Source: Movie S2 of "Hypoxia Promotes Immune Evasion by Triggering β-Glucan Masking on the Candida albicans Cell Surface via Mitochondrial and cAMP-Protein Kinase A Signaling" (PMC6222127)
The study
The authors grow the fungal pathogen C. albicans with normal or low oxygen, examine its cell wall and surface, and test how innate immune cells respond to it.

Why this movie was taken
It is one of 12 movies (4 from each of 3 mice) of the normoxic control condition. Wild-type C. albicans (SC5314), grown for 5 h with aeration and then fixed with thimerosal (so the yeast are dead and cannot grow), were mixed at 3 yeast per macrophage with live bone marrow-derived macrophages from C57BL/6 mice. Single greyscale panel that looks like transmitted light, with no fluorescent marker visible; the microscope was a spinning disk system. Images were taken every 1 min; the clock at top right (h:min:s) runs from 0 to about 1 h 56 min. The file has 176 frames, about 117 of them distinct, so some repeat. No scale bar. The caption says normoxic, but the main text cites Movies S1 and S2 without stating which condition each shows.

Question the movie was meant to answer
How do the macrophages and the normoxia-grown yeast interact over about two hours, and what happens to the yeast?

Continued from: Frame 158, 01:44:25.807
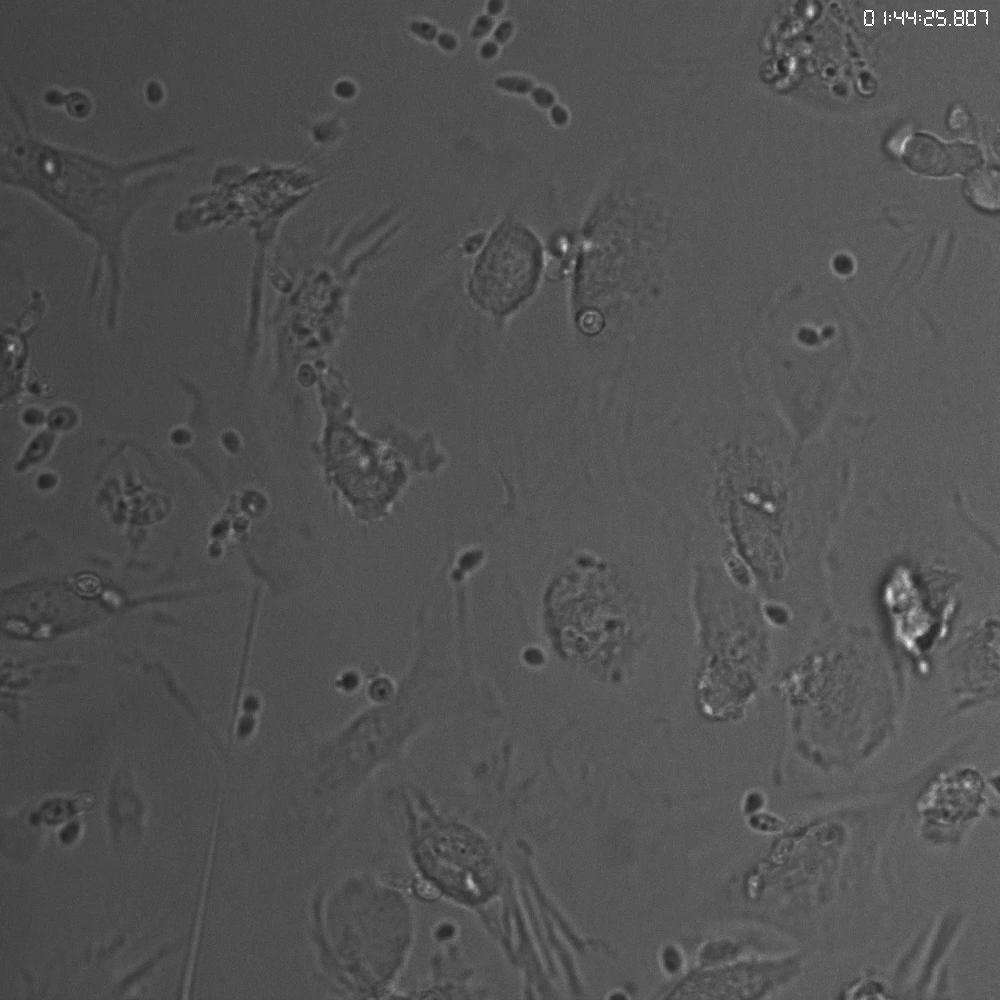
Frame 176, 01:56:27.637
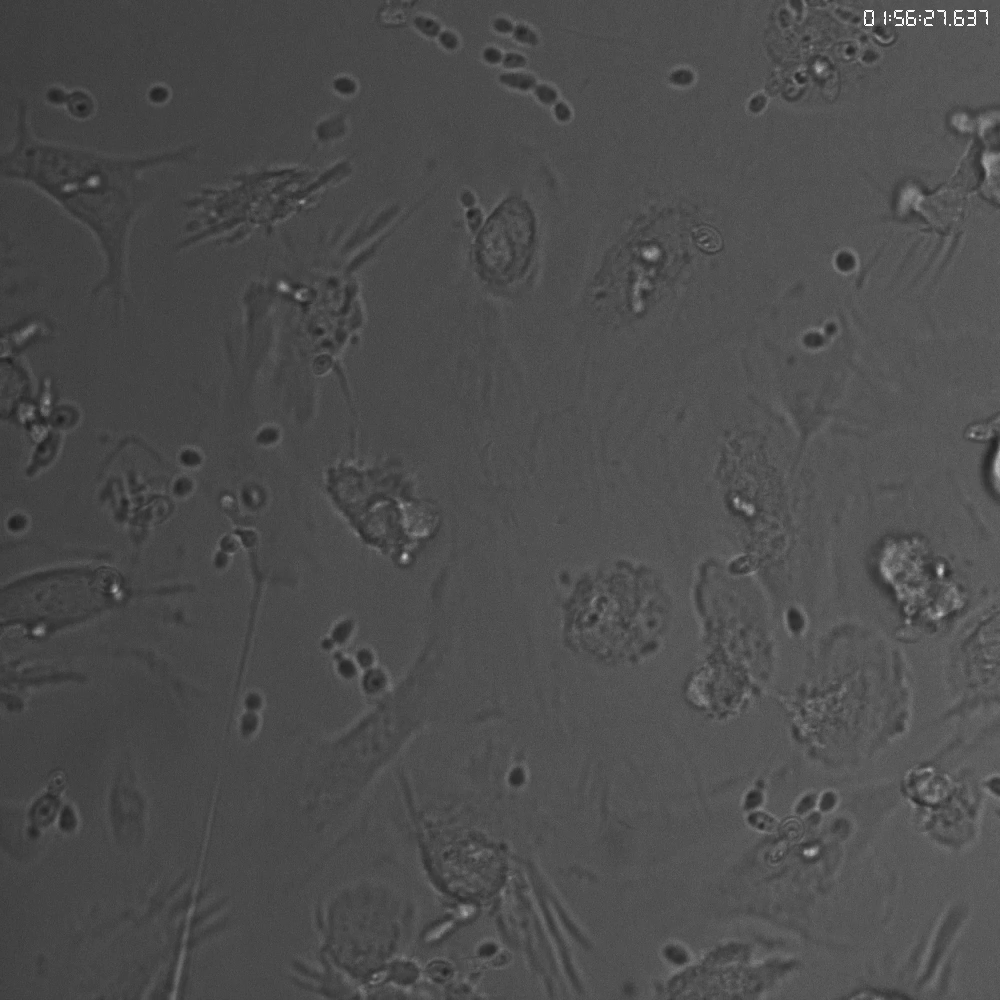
The macrophages end the movie still repositioning and sorting prey, with no visible breakdown. The granular macrophage right of centre turns its bright pair repeatedly while its own outline changes, best explained by a phagosome moved by the cytoskeleton; another yeast swings at the lower margin but is still not clearly ingested, and the one it lost stays free nearby. The upper-centre macrophage separates from its neighbour and carries its bright yeast from its edge toward its middle, while its budded yeast ends at the opposite margin, probably surface-bound.

The lower-middle macrophage's bright elongated body swings out past the margin at 1:48 and is not seen within the cell again, so its uptake was not established; the pair beneath the cell at the end is the chain that was attached there all along. The spiky macrophage left of centre contracts again after extending a lobe by 1:50.

The flat cell still holds its rimless cluster, the most secure uptake in the field. The kite-shaped macrophage leaves its pair untouched, and many yeast remain free. Over nearly two hours, these macrophages bind and probably engulf some normoxia-grown yeast, but inconsistently. The distinguishable yeast stay whole, although internal digestion could go unseen without markers.

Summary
These macrophages hunt with changing membrane: receptors probably grip sugars in the yeast wall, and actin-driven spreading and actomyosin contraction move the bound prey. The yeast are dead, so their rising number reflects settling, not growth. At time zero a few yeast touched cells, including a chain at a flat macrophage's margin. That cell drew the chain in between about 2 and 5 minutes, held about seven bodies by 14 minutes, and kept the cluster to the end. From about 20 to 45 minutes other macrophages pulled yeast across thin lamellae toward their bodies. Later, cells alternated contraction with spreading. The top-right macrophage drew in a four-yeast chain, finishing at about 65 minutes. The thick central macrophage showed several yeast within or against it at 59 minutes, was compact with dark bodies beside it by 1:29, and was flat again at 1:56. Some apparent captures failed: the granular macrophage pulled two yeast within its outline at 52 to 54 minutes, but they protruded again at 79 and one came free at 1:42. The same cell closed over a mother-bud pair by 74 minutes and turned it as a unit from about 91, which supports uptake. Many yeast stayed free.

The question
The movie answers the question partly. Macrophages bind, pull and probably engulf some yeast, but unevenly: the flat cell holds its cluster from 6 minutes to the end, and the top-right macrophage contains many bodies by 1:29 and 1:56. The kite-shaped cell leaves its pair almost unmoved from 29 minutes onward. Clearly recognisable yeast remain whole, and I saw no convincing wall breakdown. Without a membrane or acidity marker, overlap cannot be separated reliably from uptake, nor slow digestion from intact storage. This single field cannot give a rate or show the effect of oxygen, and the condition rests on the caption alone.

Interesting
1. Prey load is very uneven between neighbours. This could reflect differences in receptor level or activation, or simply chance contact. I am fairly sure of the unevenness, not its cause. Staining Dectin-1 and mannose receptor, then counting contacts and uptake per cell, would test it.

2. Being drawn inside the outline is not final. The granular macrophage lost one of two yeast it had held for about an hour, yet kept a pair captured later, and the loss came during repeated contraction and spreading. Open cups may let go under contraction, or a closed phagosome may have been emptied. I am confident of the loss, but the sorting is a guess. A membrane or actin reporter, a dye that reaches only outside yeast, and myosin II inhibition would test it.

3. Dead yeast gather side by side, at the top and beside the triangular macrophage by 1:56; the companion normoxic movie shows similar groups. Surface adhesins may make them stick, giving macrophages larger targets, but drift or nearby cell movement could explain it. My confidence is low to moderate. Yeast-only wells, gentle flow and adhesin mutants would test it.

